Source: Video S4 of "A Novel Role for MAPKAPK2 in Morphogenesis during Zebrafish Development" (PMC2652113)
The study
The authors examine epiboly, the process in which the blastoderm at the animal pole spreads and thins over the yolk cell of the early zebrafish embryo. They compare wild-type embryos with embryos from mothers carrying a maternal-effect mutation, betty boop (bbp), and ask which gene and which cellular processes are involved.

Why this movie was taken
It is the wild-type half of a pair of calcium recordings; the other is of a bbp embryo. One live, wild-type embryo is shown in a single panel, filmed from early epiboly through 50% epiboly. The embryo was injected at the 1-cell stage with a Fura-2 calcium indicator (Fura-2 dextran or Bis-Fura2) and imaged ratiometrically. The picture is pseudo-coloured: cool colours mean low calcium signal, warm colours high; black is background. Image pairs were collected every 15 s according to the methods; the file has 299 frames, but whether each frame is one time point is not stated. No clock, scale bar, colour bar or orientation label is printed.

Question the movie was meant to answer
What does the calcium signal do over time, and where in the embryo, during early epiboly in a wild-type embryo?

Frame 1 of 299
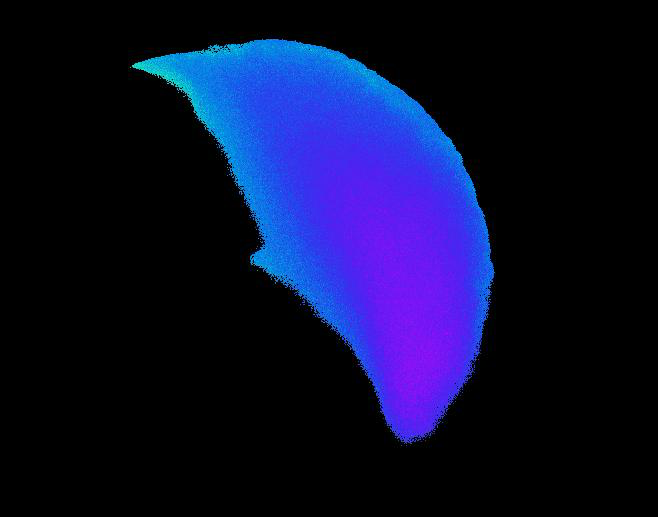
The blastoderm sits as a cap on the large yolk cell, and in this side-on view it fills most of the signal: its convex face would be the outer, animal surface, and its concave face would border the yolk, which is mostly dark. In zebrafish, the cap consists of deep cells beneath a thin epithelium, the enveloping layer, whose margin is attached to the yolk syncytial layer, a multinucleate rim of the yolk cell. During epiboly the deep cells intercalate radially and thin the cap, while yolk microtubules and, later, actomyosin at the margin help draw it vegetally. Calcium can trigger actomyosin contraction, so the recording asks where and when it rises as this machinery starts up.

Fura-2 reports calcium as a ratio, which largely corrects for tissue thickness and dye loading. The embryo is now at a quiet baseline: the ratio is low throughout the cap, with no distinct cell or patch in a calcium transient. The smoothly higher ratio along the rims and at one tapered end could be a modest standing difference, but dim, thin edges also make ratios unreliable. One still frame cannot exclude brief signals between time points. Transients in enveloping layer cells and waves in the yolk syncytial layer are known from other zebrafish work, so both deserve watching.

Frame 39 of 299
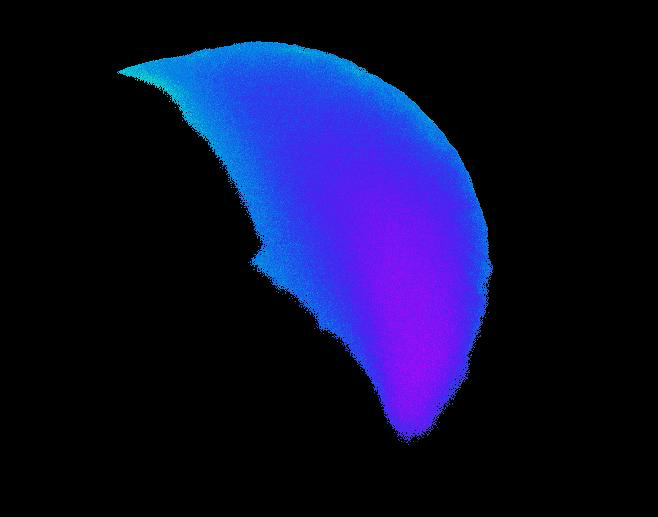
The blastoderm appears to start spreading over the yolk while its calcium stays at baseline. One tapered margin creeps steadily outward, by only a few percent of the cap's length, and the outer surface just behind it settles slightly. The opposite margin barely moves, so a small roll of the embryo could explain part of this; symmetric advance would be the stronger sign of epiboly. If it is spreading, deep-cell intercalation and the yolk cell's pull on the enveloping layer are the likely drivers, though neither can be seen here.

No cell flashes and no wave crosses the cap or runs along its margin in the sampled frames. The raised ratio at the advancing tip travels with it and keeps about the same level, which favours a standing difference or thin-edge effect over a calcium transient. So this early movement, if real, needs no large, sustained, tissue-wide calcium rise; brief or single-cell signals could still be missed.

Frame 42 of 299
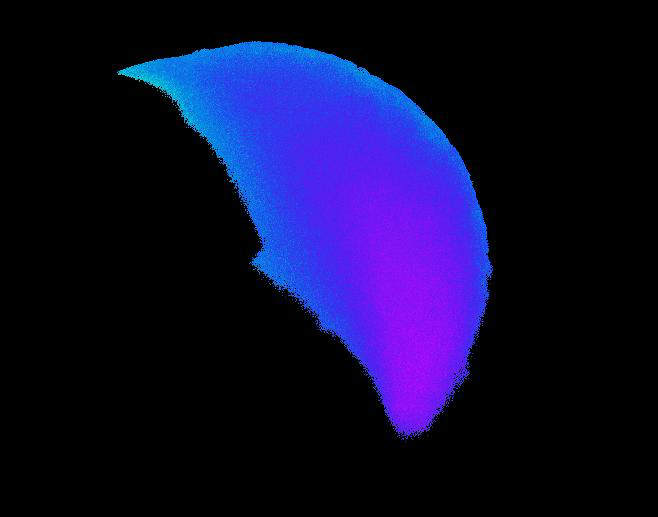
The blastoderm stays at its calcium baseline for most of this interval, then its Fura-2 ratio starts to fall abruptly in the last frame. The fall is several times larger than the frame-to-frame flicker and is shared by the thin tip, both rims and the low-ratio zone, which reaches further from the blunt end toward mid-cap. The thin tip, mid-cap and blunt end change together, with no focus, moving front or leading cell layer, so a calcium wave in the enveloping layer or yolk syncytial layer explains it poorly. A real fall would need cells throughout the cap to clear calcium in step; a shift in illumination, background or the balance of the two excitation images is simpler, though not proven.

Neither margin advances measurably. That fits epiboly's slow pace, since this interval is only about 45 s if each frame is one 15-s time point, and it neither supports nor weakens the earlier choice between spreading and a slight roll. No cell transient is resolved.

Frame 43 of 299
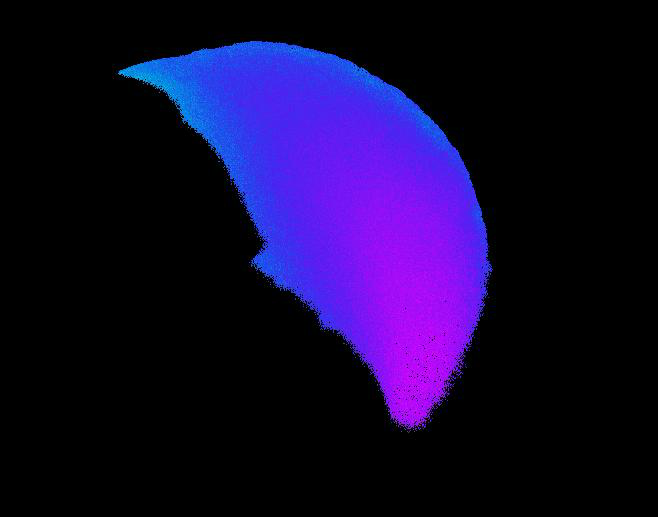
The blastoderm's Fura-2 ratio completes a step down across the whole cap, continuing the fall that began in the previous frame; roughly 30% of the total drop came then and 70% comes now. The lowest-ratio zone spreads up from the blunter margin toward the middle, the rims and the opposite thin tip fall too, and scattered pixels near the blunt end drop out, probably because they pass below the display floor or signal threshold.

A biological fall would require pumps to clear cytosolic calcium in the enveloping layer, deep cells and any yolk syncytial layer in view together, from an already quiet baseline, within about 30 s if each frame is one time point. That is unlikely: the gradient keeps its shape, and the first frame took nearly the same share of the fall at every position from tip to tip, with no moving front and no cell or layer leading. An imbalance between the two excitation images is the likelier cause, though one step cannot prove it; a quick rebound would support it. The blunt margin's slight shortening probably reflects the same signal loss, not retraction. No calcium transient or wave appears.

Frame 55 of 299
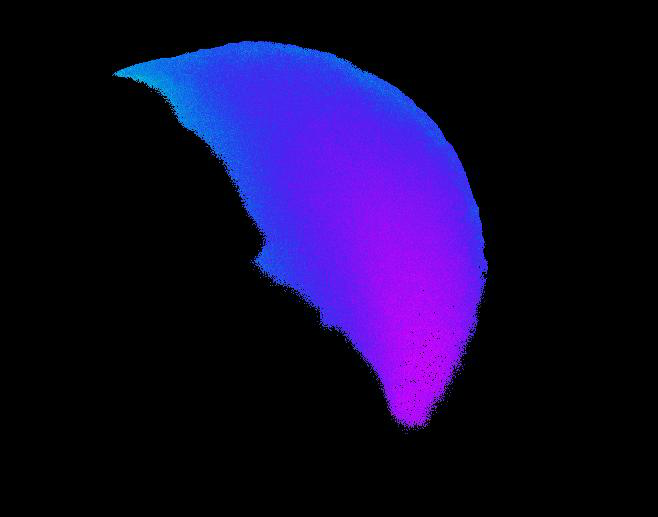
The blastoderm is probably still spreading and thinning: its thin-tipped margin creeps a little further out over the yolk, while the outer surface along the opposite flank settles slightly inward. The yolk-facing border beneath that flank barely moves, so simple drift of the embryo explains this poorly. Thinning by deep-cell radial intercalation, under a spreading enveloping layer, fits better, though individual cells are not resolved. The blunt margin still does not advance, so a slight roll remains possible.

The cap's Fura-2 ratio stays near its new, lower level with the same graded pattern, and scattered dropout persists near the blunt end. The quick rebound that would have favoured a momentary excitation imbalance has not come. A lasting shift in illumination or background and a small real fall in resting calcium both remain possible. No enveloping-layer transient or marginal wave is resolved, so this slow reshaping proceeds without a visible calcium surge.

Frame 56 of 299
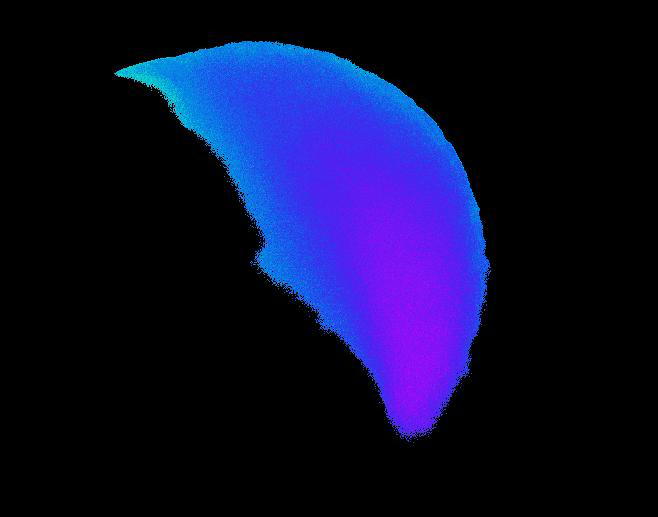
The blastoderm's Fura-2 ratio steps back up across the whole cap between these two frames, roughly mirroring the earlier drop: the lowest-ratio zone shrinks, both rims and the thin tip rise, and the scattered dropout near the blunt end vanishes. The graded pattern stays the same, with no focus, front or leading cell layer. Zebrafish calcium waves in other work usually travel at about 5–10 µm/s, so one would need roughly a minute or more to cross the cap. A rise everywhere within about 15 s would need near-simultaneous release throughout the tissue. A paired down-and-up step therefore favours a temporary shift in excitation or background, though a small synchronous calcium change is not excluded.

The blunt margin and nearby outer flank also expand at once, far too fast for epiboly, so signal threshold probably sets those edges; the inward flank movement I read as thinning at frame 55 is weaker evidence than I suggested.

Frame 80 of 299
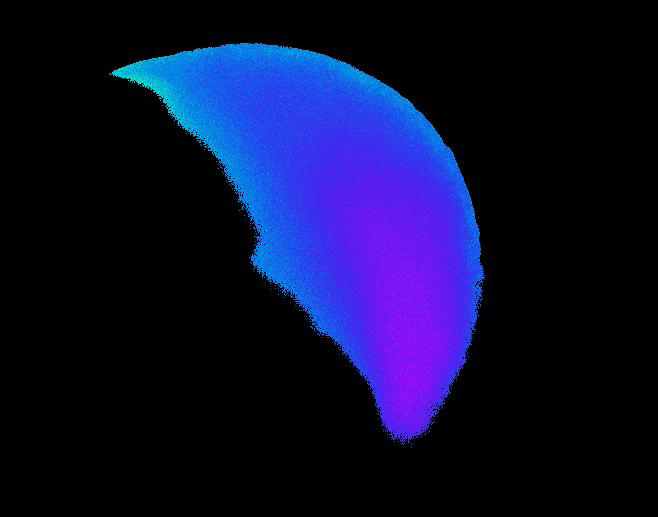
The blastoderm now shows better evidence of spreading. Both margins creep outward over the yolk, including the blunt one that had lagged, while the outer surface settles inward by a similarly small amount. The yolk-facing border shifts less than the outer flank, so the cap there probably thins slightly, partly restoring the frame 55 reading. These changes build gradually at a stable ratio level, making a threshold jump less likely than at frame 56. A small bump on the outer flank also shifts toward the blunt margin. Some roll could contribute, but a simple roll poorly explains both tips extending. Deep-cell intercalation and enveloping-layer spreading are the likely causes, though neither is resolved.

Calcium holds its graded baseline, with no transient or marginal wave seen in the sampled frames over about six minutes, if each frame is one time point. Early spreading therefore proceeds without a visible sustained calcium rise; brief local signals may be missed.

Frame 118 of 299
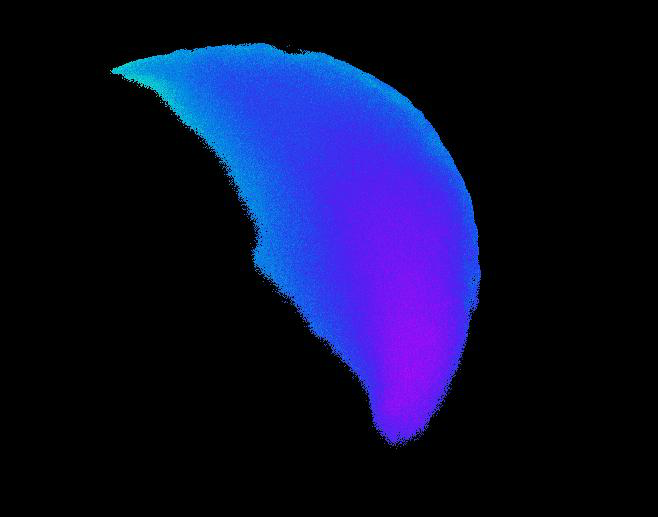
The blastoderm mainly slides around the yolk in one direction, with little clear symmetric spreading. The blunt margin curls toward the yolk and the outer flank behind it settles inward, while the thin tip shifts slightly and gains no ground. Surface features also move toward the blunt margin, so a small roll of the embryo now looks more likely than I allowed at frame 80. The flank bump travels farther than either tip, though, so enveloping-layer spreading or cap thinning probably contributes too.

A shallow indentation forms on the outer surface and deepens gradually. It may be a local contour change in the enveloping layer or a patch falling below signal threshold; no raised calcium ratio accompanies it.

The lowest-ratio zone withdraws gradually toward the blunt margin, leaving the mid-cap slightly higher. Tissue displacement, thickness or a small rise in resting calcium could explain this. Early in the interval, at frame 85, one speck in the interior of the cap, probably smaller than a cell, reads high for a single frame and is gone in the next. That is too small and brief to count as a cell's calcium transient without a repeat; a particle or detector hit is likelier. No enveloping-layer transient or marginal wave is resolved.

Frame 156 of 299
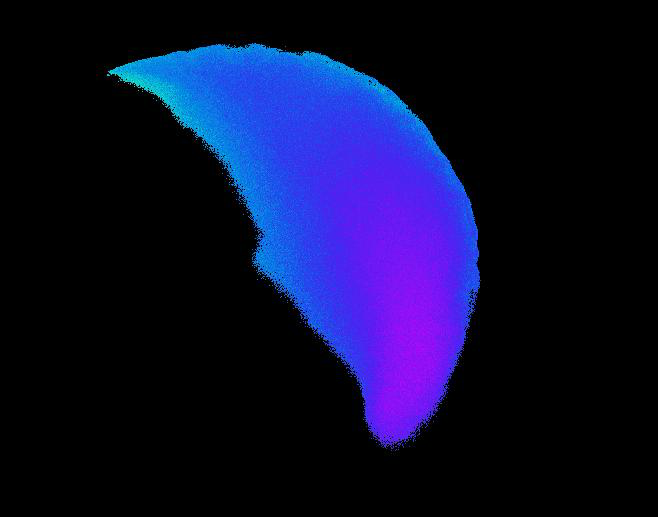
The blastoderm bends further around the yolk and probably thins slightly while its calcium stays at rest. The thin-tipped margin gains less than half a percent of the cap's length, within edge noise. The blunt margin moves by about one and a half percent, mostly by bending toward the yolk. The outer flank toward the thin tip settles inward while the yolk-facing border opposite it holds still, so the mid-cap loses roughly one to two percent of its thickness there. A simple roll should not bring the two faces closer, so slow epiboly probably contributes, although the gain is barely above edge noise. Deep-cell intercalation beneath the enveloping layer remains the probable driver.

The outer indentation broadens and shallows instead of deepening. Small gaps in signal come and go just inside the neighbouring rim, so dim edge tissue falling below threshold now explains the indentation better than a local enveloping-layer contraction.

The lowest-ratio zone stops withdrawing and the graded pattern holds, arguing against a sustained rise in resting calcium. No cell transient or marginal wave is resolved, over roughly nine and a half minutes if each frame is one time point.

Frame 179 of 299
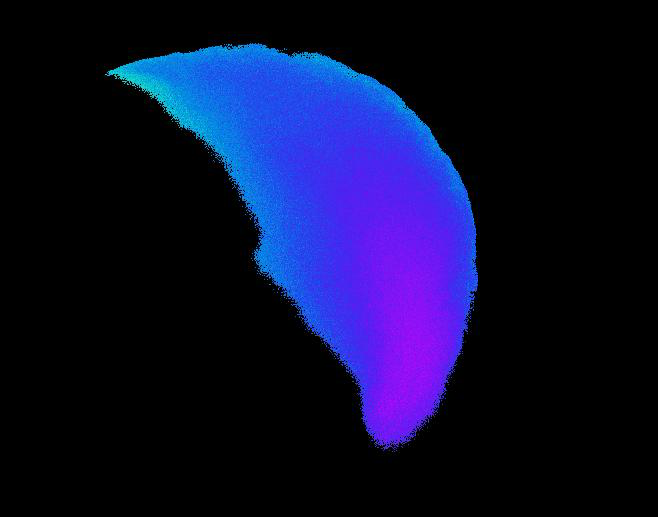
An enveloping-layer cell, or a small group of them, may be raising its calcium on the outer flank as the interval ends. From about frame 174 a patch of the outer rim, on the thin-tip side of the flank bump, grows higher in Fura-2 ratio than the rim on either side. It spans about 5% of the cap's length, probably one or a few enveloping-layer cells wide. It builds over about a minute and a half, if each frame is one time point, without spreading along the rim, so it is no travelling wave. Dim edge tissue changing thickness could imitate it, and the layer itself is not resolved, so this is only a candidate transient.

The blastoderm otherwise reshapes only slightly. The thin tip gains less than one percent of the cap's length and the blunt margin barely extends, so spreading has almost stalled at this resolution, consistent with slow epiboly. The flank near the bump settles inward by a similarly small amount, and near the blunt end the yolk-facing border shifts toward the yolk with it, so that end is bending or rolling as a unit. At mid-cap the yolk-facing border hardly moves, which leaves room for slight thinning by deep-cell intercalation. The ratio along the yolk-facing rim stays level, and no marginal wave is resolved.

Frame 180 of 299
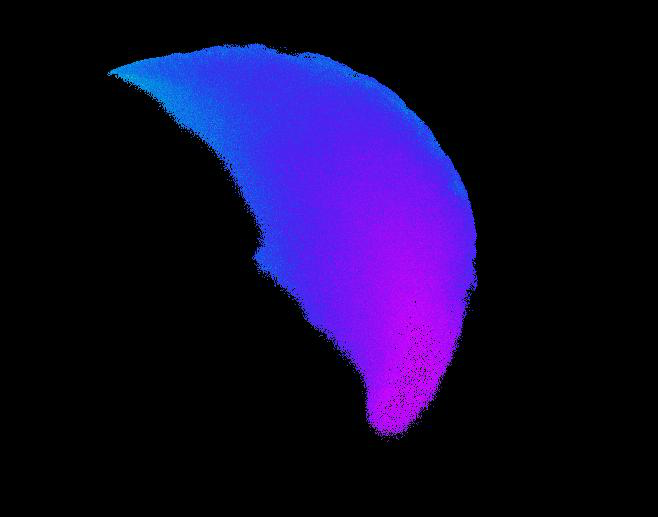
The blastoderm probably has not changed its overall calcium physiology here, although its Fura-2 ratio drops a step across the whole cap between these two frames. This nearly repeats the frame 43 fall: the lowest-ratio zone expands toward mid-cap, the thin tip and both rims drop together, and scattered dropout returns near the blunt margin. For a real fall, the enveloping layer and deep cells would all have to pump out or store calcium in step, from an already low baseline, within about 15 s if each frame is one time point. No cell or layer leads and the gradient is preserved, so a recurring shift in excitation or background is more likely, though not proven.

The raised patch on the outer flank drops with everything else but still stands out from the rim beside it. Its local contrast survives the step, so it is probably a separate event, and a brief calcium rise in one or a few enveloping-layer cells remains possible.

The blunt margin shortens at once while the thin tip scarcely moves, which fits dim tissue falling below threshold better than retraction. No wave is resolved.

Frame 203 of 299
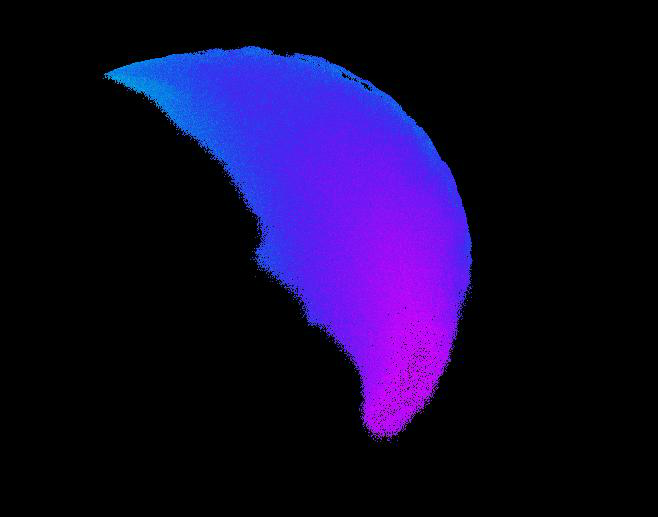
The blastoderm thins more clearly now while most of it stays at resting calcium. The thin-tipped margin creeps out by about one percent of the cap's length, and the outer flank settles inward by a similar amount while the mid-cap yolk-facing border holds nearly still, so the mid-cap loses roughly 3 to 5% of its thickness in under six minutes, if each frame is one time point. Deep-cell intercalation beneath a spreading enveloping layer would produce this.

The raised patch on the outer flank peaks at about frame 181 or 182 and fades by about frame 188, without moving along the rim. It lasted about three and a half minutes in all, which fits a local calcium transient in one or a few enveloping-layer cells, though a passing change in the dim edge is not excluded.

A narrow slit opens just inside the outer surface, growing from scattered gaps and leaving a thin strip of labelled tissue outside it. The strip could be enveloping layer over a fluid space above the deep cells, but dim tissue below threshold or imperfect alignment of the excitation images is as likely.

The overall ratio stays at its lower level without rebounding, so a small sustained fall remains possible. No marginal wave is resolved.

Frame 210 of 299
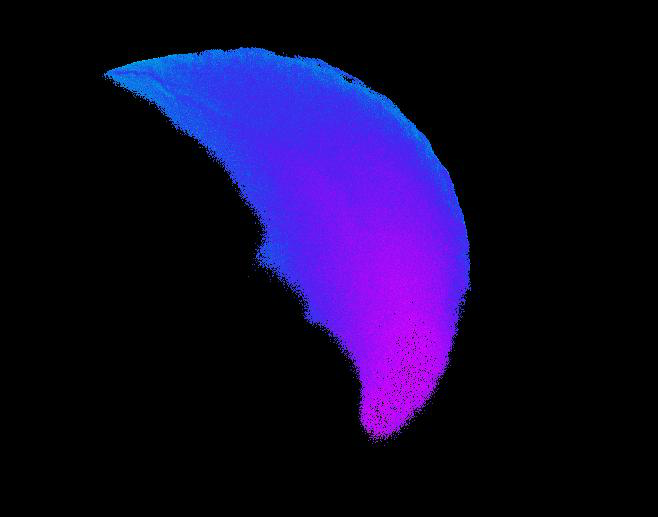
The blastoderm probably shifts abruptly at the last frame, after holding its calcium baseline through the rest of the interval. The Fura-2 ratio rises along the outer flank, where the enveloping layer should lie, while it falls along the yolk-facing rim behind the thin tip, and a narrow low-ratio line appears running from that tip into the cap. An enveloping-layer calcium rise could explain the outer rim, but not the simultaneous opposite change across the cap. Movement between the paired excitation exposures would raise one edge and lower the other, and would outline internal boundaries. The line may therefore mark a fold or tissue border, perhaps near the yolk syncytial layer, rather than a calcium signal.

The flank bump jumps slightly toward the blunt margin at the same time, which supports a small roll or tissue movement; its cause is not visible. Both margins barely advance. The slit under the outer surface shrinks gradually beforehand, weakening the idea of a stable fluid space. If the outer rim stays raised after the opposite changes disappear, a local calcium rise becomes more likely.

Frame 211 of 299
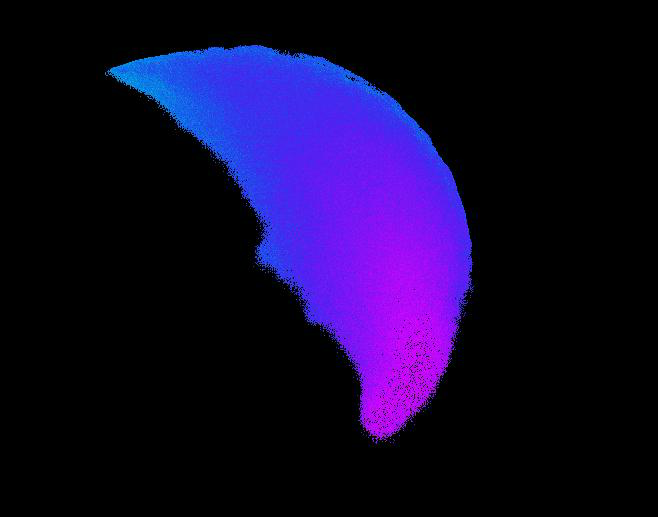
The blastoderm returns to its calcium baseline, and the abrupt event at frame 210 was most likely movement rather than signalling. The outer flank's raised ratio falls back to a narrower, weaker rim, while the yolk-facing rim behind the thin tip recovers and the line running from that tip disappears. All three reverse together, so the test I set goes against an enveloping-layer calcium rise, and the line was probably a misaligned tissue border rather than a fold. A very brief transient is not excluded.

The outline also shifts: the outer flank moves slightly outward and the thin tip slides slightly back toward the cap, while the blunt margin and mid-cap yolk-facing border hold still. This is too sudden for epiboly and opposite to its thinning. A small roll, or a brief shape change of the yolk cell or blastoderm, could cause it, but no driving force is visible. No marginal wave is resolved.

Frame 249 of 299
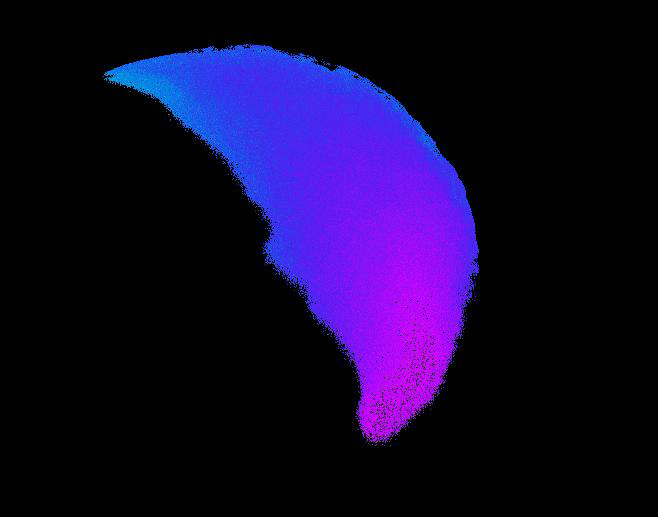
The yolk probably pushes up beneath the blastoderm while the cap wraps slightly further around it and thins a little on the thin-tip side. The yolk-facing border moves gradually away from the yolk along most of the cap, by one to two percent of the cap's length. The outer flank near mid-cap and the bump moves outward by up to about one percent, but nearer the thin tip the outer surface stays put. The cap there therefore loses about 2 to 4% of its thickness, while the bump region shifts with hardly any thinning. The thin tip edges out and bends toward the yolk and the blunt margin barely extends. Yolk pushing animalward, as in zebrafish doming, combined with deep-cell rearrangement and slow enveloping-layer spreading could explain this; a roll of a curved embryo could carry part of the outward shift but would not bring the two faces closer.

The strip outside the slit is lost, and gaps and a notch reappear nearer the thin tip, which favours threshold dropout over a fluid space.

The graded Fura-2 baseline holds, with no sustained rise, cell transient or marginal wave resolved over about nine and a half minutes if each frame is one time point.

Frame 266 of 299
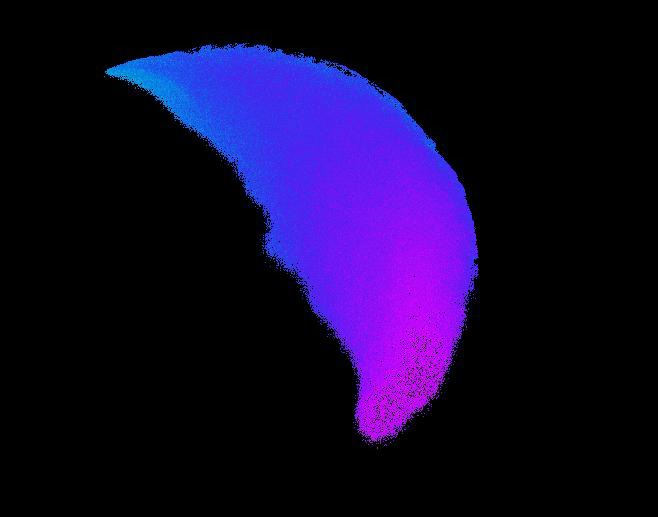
The blastoderm holds its margins and its resting calcium here, and probably thins very slightly, over a little more than four minutes if each frame is one time point. The mid-cap yolk-facing border continues to move away from the yolk, by about one percent of the cap's length, while the outer flank no longer moves outward, so the mid-cap loses some 1 to 3% of its thickness. That is the direction expected if yolk doming and deep-cell rearrangement continue. Neither margin makes a clear gain over the yolk: the blunt one stays put within its ragged edge, and the thin tip lifts slightly away from the yolk without lengthening. That partly undoes the bend toward the yolk I noted at frame 249, so I should lean less on that bend as enveloping-layer spreading.

The graded Fura-2 ratio keeps its pattern. Dropout near the blunt margin changes in density without a consistent trend, and the outer notch fills while small gaps remain beside it, as expected for tissue near threshold. No enveloping-layer transient or marginal wave is resolved.

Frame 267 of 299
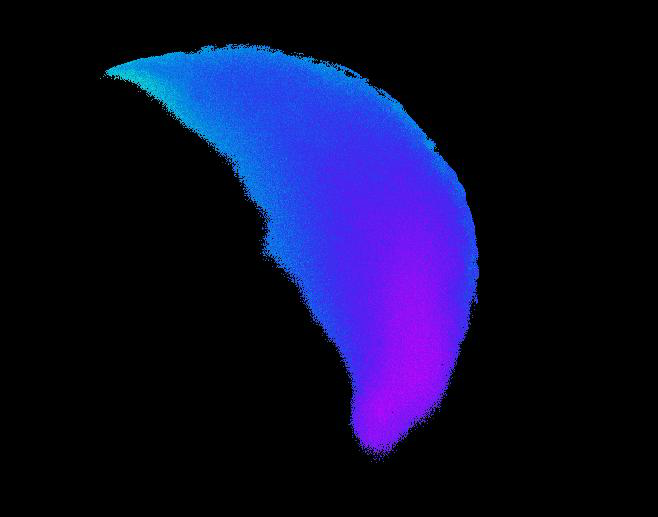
The blastoderm probably has not changed its calcium physiology, although its Fura-2 ratio steps up across the whole cap between these two frames. Both rims, the thin tip and the low-ratio zone rise together, the graded pattern is kept, and the dropout near the blunt margin almost vanishes. A real rise would need calcium release or entry in enveloping-layer and deep cells almost in step, within about 15 s if each frame is one time point, yet no cell, layer or front leads.

The cap has now twice stepped down and later back up, with low periods of very different lengths. Such switching fits a shift in excitation or background better than a cellular calcium rhythm, and weakens the sustained fall I left open at frame 203. A synchronous calcium change is not strictly excluded.

The blunt margin lengthens at once while the thin tip barely moves, so dim tissue crossing threshold explains it better than epiboly. No transient or marginal wave is resolved.

